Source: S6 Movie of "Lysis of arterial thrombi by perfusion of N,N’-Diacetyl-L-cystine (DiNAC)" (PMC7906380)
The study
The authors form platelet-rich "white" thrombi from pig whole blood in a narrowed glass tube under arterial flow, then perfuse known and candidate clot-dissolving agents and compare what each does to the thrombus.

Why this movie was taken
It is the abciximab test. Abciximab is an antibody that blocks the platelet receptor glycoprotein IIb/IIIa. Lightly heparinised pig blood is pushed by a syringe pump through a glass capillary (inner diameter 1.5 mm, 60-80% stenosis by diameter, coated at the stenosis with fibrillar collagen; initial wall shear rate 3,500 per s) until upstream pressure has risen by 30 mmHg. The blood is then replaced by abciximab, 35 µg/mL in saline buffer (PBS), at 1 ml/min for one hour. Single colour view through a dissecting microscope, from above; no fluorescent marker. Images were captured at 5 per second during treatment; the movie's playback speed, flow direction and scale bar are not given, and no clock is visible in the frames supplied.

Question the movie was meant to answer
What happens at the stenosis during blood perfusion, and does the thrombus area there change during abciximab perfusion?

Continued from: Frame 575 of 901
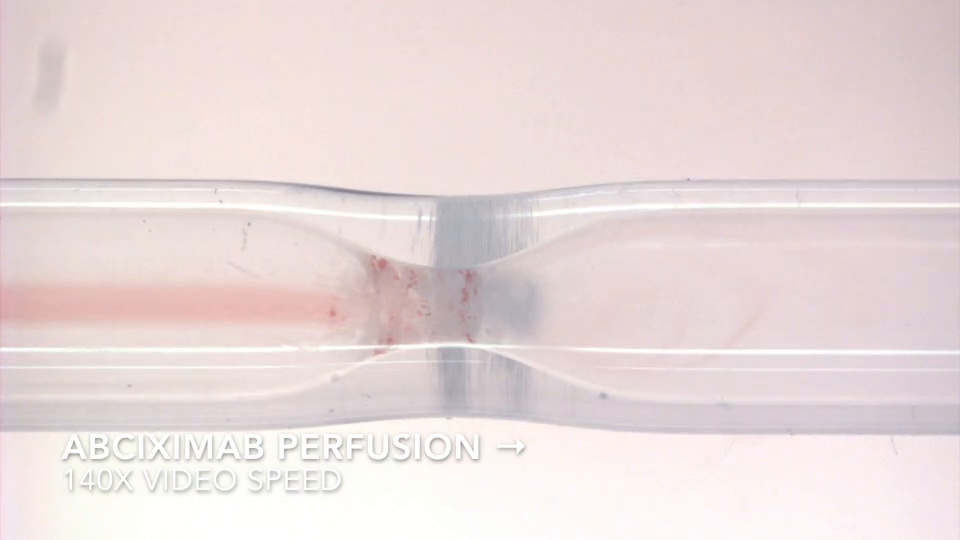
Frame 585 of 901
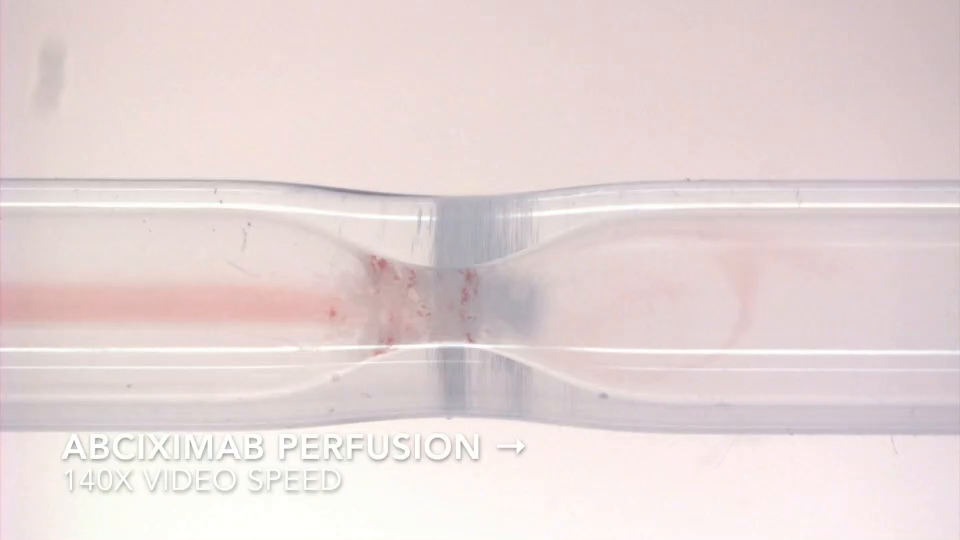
The thrombus core stays anchored while another small pulse of red cells escapes past it. Over roughly 45 seconds at the stated playback speed, the trapped flecks along both throat walls and the remaining fleck at the leading edge keep their places. So short an interval adds little about abciximab beyond showing that no aggregate breaks free.

Downstream, the leftover wisp strengthens into an arc at the eddy's far end, with a faint streak inside it. By the end, red cells trail along one wall and divide: some turn across the lumen and curl back, while a fainter trail continues downstream. That fork probably marks where the jet from the off-centre channel meets slower fluid, part feeding the eddy and part leaving. It would explain how the eddy both refills and clears between pulses. The settled upstream band keeps its width, so the leak remains small.

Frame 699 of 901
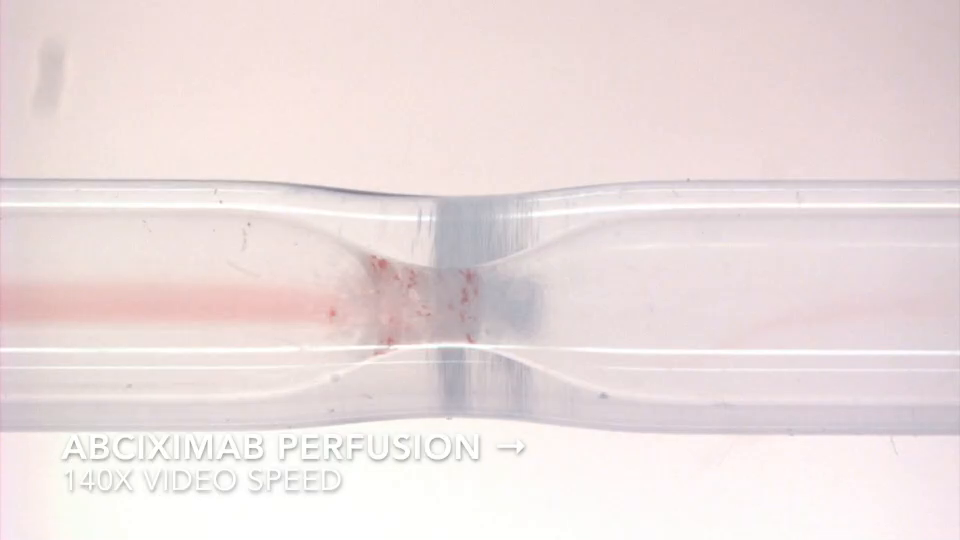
The thrombus core resists about nine more minutes of perfusion, which makes roughly 45 minutes of abciximab at the stated playback speed. Most trapped red-cell flecks and the remaining fleck at the leading edge keep their places, although some along one wall upstream of the throat fade, and no pale fragment leaves. Slow antibody penetration becomes a less satisfying explanation for the surface, which has had a long time to bind drug. The ragged upstream fronds smoothed away early, yet the border now holds, so any loosening was probably confined to weakly held outer aggregates. Bridges deeper in the mass that already hold fibrinogen or von Willebrand factor probably stay closed.

Downstream, the loop strengthens briefly and disappears within about a minute and a half. A faint strand then lies well beyond the throat, arching, flattening, steepening again and finally fading to a slanting wisp. With the eddy no longer marked by red cells, its earlier length cannot tell us whether the channel keeps its size now. The leak may have weakened, or its path may have shifted slightly within the thrombus. The settled upstream band keeps its width but pales slightly, so it is being drawn down slowly.

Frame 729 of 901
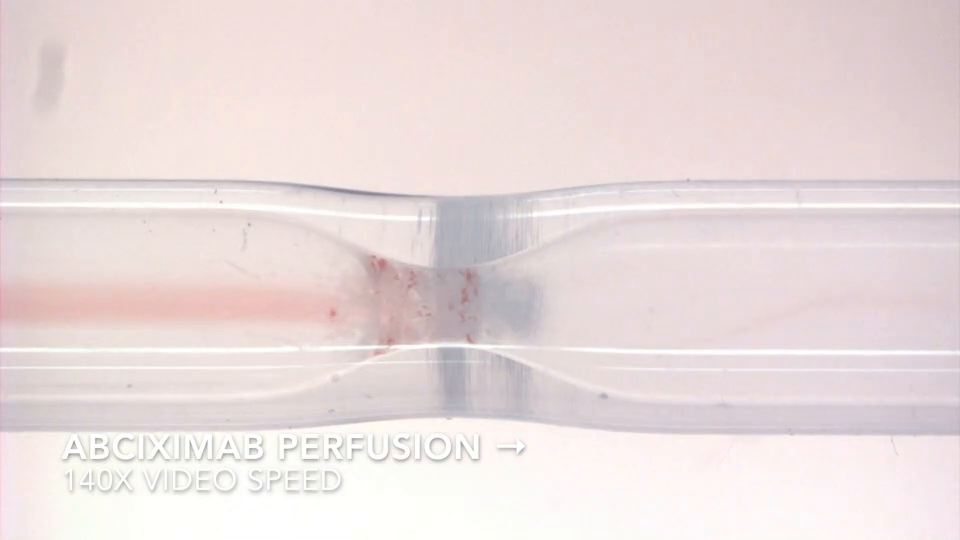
The thrombus core stays in place for a little over two more minutes at the stated playback speed. The trapped red-cell flecks along both throat walls, the smoothed upstream border and the last fleck at the leading edge keep their positions, and no pale fragment leaves. Late exposure to abciximab therefore still brings no delayed loosening of the packed platelet aggregates.

Downstream, the slanting wisp of red cells first strengthens and arches, then flattens and pales into a shallow S-curve, and no loop re-forms just beyond the throat. The leak has therefore not stopped, although its trace stays faint. The strand has no visible link back to the throat, perhaps because the few escaping cells are spread thin in the fast jet and become visible only where flow slows and they crowd together. That would explain why strands keep appearing well downstream. The settled upstream band keeps nearly the same width and tint, so the supply is barely drawn down.

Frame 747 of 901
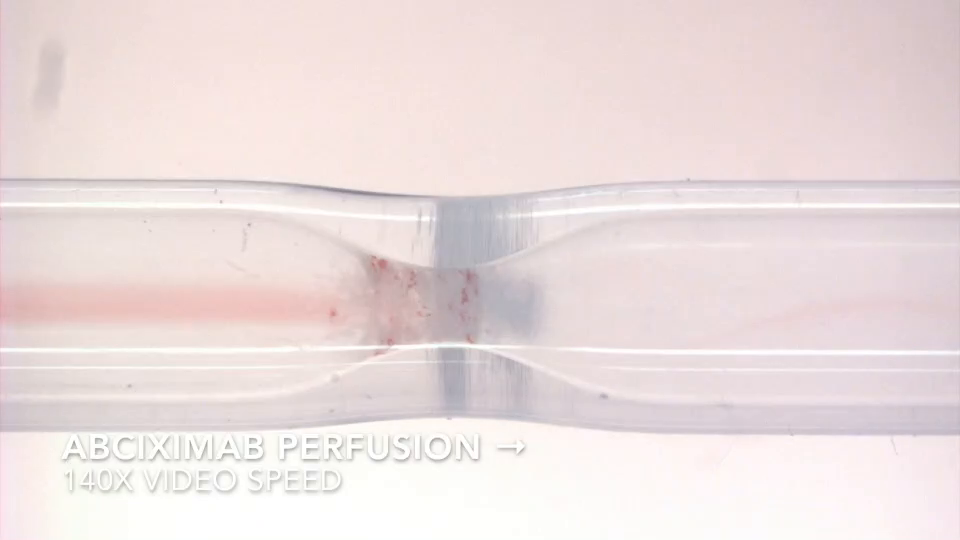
The thrombus does not visibly change over roughly another minute and a half of abciximab at the stated playback speed. The trapped red-cell flecks along both throat walls and the last fleck at the leading edge keep their places, so the packed platelet aggregates are still holding against the flow. A brief dimming affects the whole view, glass included, and the thrombus looks the same afterward.

Well downstream, the strand of escaping red cells fades slightly, strengthens into a more clearly bent streak, then pales again to a shallow slant. This small rise and fall shows that cells still trickle past the thrombus, and no loop re-forms just beyond the throat. The settled upstream band keeps nearly the same width, so the buffer is probably lifting only a few cells from its surface. Persistent flow with no visible platelet loss over this interval fits abciximab leaving the core's established IIb/IIIa bridges closed, although single platelets could leave unseen at this magnification.

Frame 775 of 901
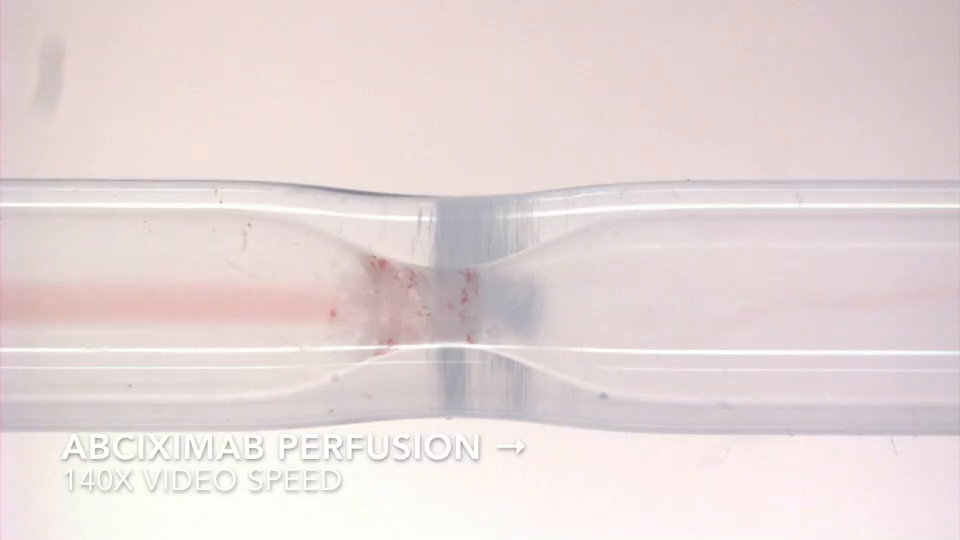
The thrombus core still does not yield over roughly two more minutes of abciximab at the stated playback speed. The trapped red-cell flecks along both throat walls and the last fleck at the end of the settled band keep their places, and no pale fragment leaves. The brief dimming covers the whole view, glass included, and the thrombus looks the same afterward.

Well downstream, the strand of escaping red cells pales almost to haze, returns as a gently arched streak, and ends as a straighter, slightly steeper slant. Its repeated fading and renewal shows that fluid still passes the thrombus and carries a few cells from the upstream band, which keeps its width. The shifting slant probably reflects slow flow wandering in the wider tube rather than a change in the thrombus, since nothing in the throat moves with it. No loop re-forms just beyond the throat.

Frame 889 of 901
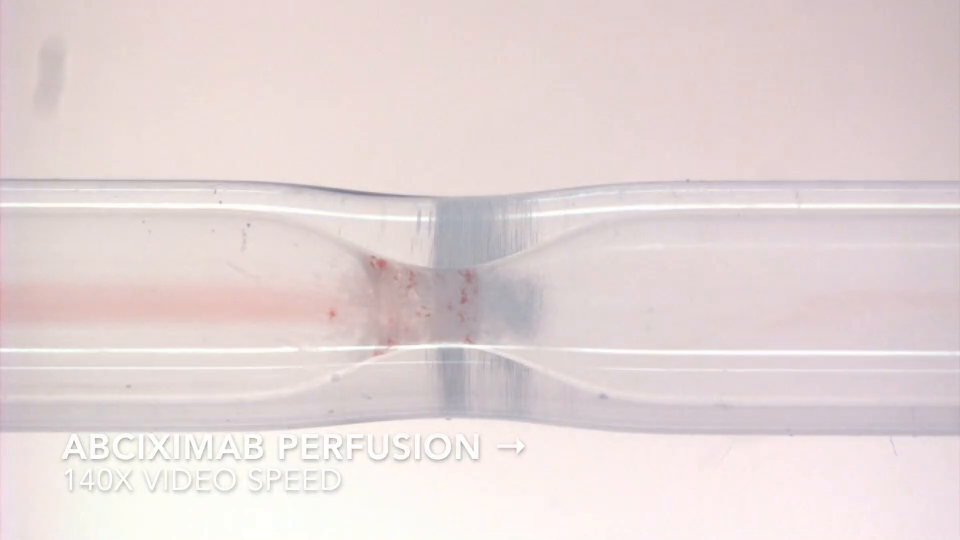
The core of the thrombus survives roughly nine more minutes, completing about an hour of abciximab at the stated playback speed. The clear red-cell flecks along both throat walls and the last fleck at the leading edge keep their places, a few fainter flecks fade, and no pale fragment leaves. The upstream red-cell band pales at similar width, and the strand well downstream arches, steepens, bends into an S and fades to a faint curve, so a small leak still passes the thrombus.

Blood perfusion therefore built a thrombus whose main mass abciximab did not visibly dissolve, although its downstream lobe and ragged upstream edge were trimmed during roughly the first twenty minutes. Blocking IIb/IIIa prevents new bridges, but it does not always leave old ones untouched: in fresh human platelet aggregates, high local doses of abciximab caused much dispersal and a plasma-level dose little (PMC3682094). Survival here probably means that enough bridges stayed occupied or out of reach, or that von Willebrand factor on glycoprotein Ib and collagen held the mass. This movie cannot exclude weak antibody binding to pig platelets, or thinning in depth that a view from above would miss.

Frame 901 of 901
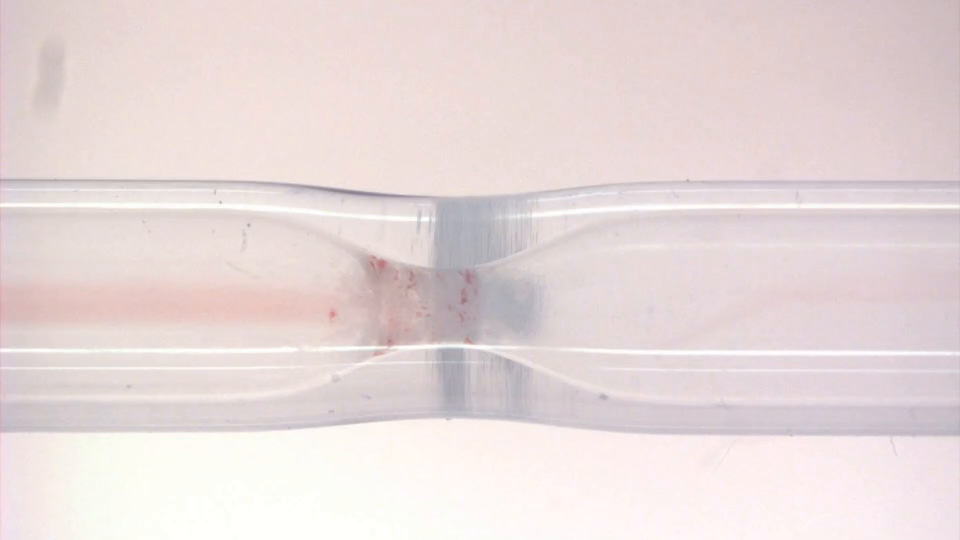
The thrombus core ends the movie still anchored, with no visible change over roughly the last minute of abciximab at the stated playback speed. The trapped red-cell flecks along both throat walls and the last fleck at the leading edge keep their places, so the packed platelet aggregates are still bearing the drag of the flow. The brief dimmings affect the whole view, glass included.

Red cells still trickle past. Downstream, the faint strand strengthens into an S-bend, then pales and shifts, and finally reaches back a little closer to the throat as a thin slant. That fits a weak, uneven supply through a channel that remains open to the last frame, with the upstream band nearly unchanged over this interval as its probable source. An open path also means buffer could keep delivering antibody to the exposed platelets, so lack of flow is an unlikely reason for the thrombus's persistence. Occupied IIb/IIIa bridges and von Willebrand factor links could both be holding it, though neither is measured here.

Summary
Pig platelets build a thrombus on the collagen-coated stenosis. From other work, von Willebrand factor captures them through glycoprotein Ib, then IIb/IIIa bridges bind them together (PMC6863762). At the stated 140-fold speed, assuming 30 frames per second, each frame spans about 4.7 seconds. Blood fills a smooth throat at the start; the first pale patches show by about frame 51 (4 minutes), and by frame 111, about 8.5 minutes in, pale platelet masses cover the throat and its upstream shoulder, and abciximab begins. Within about 5 minutes (frame 181), buffer clears most loose red cells and exposes the thrombus with its trapped red flecks. The edges then change: a small lobe just beyond the throat fades away by about frame 260, the ragged upstream fronds smooth off by about frame 350, and the leading knot of red cells dwindles to one fleck by about frames 400 to 450. The main mass in the throat stays anchored for the hour. Red cells, probably settled on the tube floor, form an upstream band that narrows until about frame 243, then keeps its width while its tint falls by about half. They escape in pulses, as loops just beyond the throat that alternate with strands farther downstream; after about frame 600 only faint strands remain.

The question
During blood perfusion, platelets accumulate at the stenosis into a thrombus (frames 51 to 111). During abciximab, the main mass does not visibly dissolve: the clear throat flecks keep their places from frame 243 to 901, and no large piece is seen to detach. The visible area is not perfectly constant, because both edges are trimmed in roughly the first twenty minutes. In the study's buffer-only movie the throat flecks also fade by about a third, so that slow loss needs no drug, but its flecked edges persist much better. By contrast, in its DiNAC movie the thrombus breaks up and clears. One run of each cannot show that abciximab caused the edge loss. Occupied IIb/IIIa bridges and von Willebrand factor links could explain the core's persistence, but weak binding to pig platelets could too. High local doses of abciximab disperse fresh human aggregates (PMC3682094), so failure to open bridges is not a given. A view from above also misses thinning in depth.

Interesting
1. The thrombus loses its downstream lobe and upstream fringe while its throat core holds (frames 193, 243, 321, 445). Weak outer platelet aggregates may erode, or only loosely held red cells may leave. The loss is clear; its cause is uncertain. Labelled platelets and red cells, in repeated runs with and without abciximab, would separate these.

2. Red-cell loops beyond the throat recur until about frame 595, then only far strands remain. The jet through the thrombus may have shifted or weakened, or too few red cells remained to mark the eddy, since the upstream band keeps paling. The change is clear, but my confidence in any cause is low. Tracer beads at constant concentration, with upstream pressure, would test this.

3. The thrombus extends farther upstream than downstream (frames 129, 243). Accelerating flow may favour von Willebrand factor stretching and platelet capture there, although uneven collagen could do the same. I am fairly sure of the asymmetry, not the cause. Collagen mapping, reversed flow and von Willebrand factor blockade would test it.

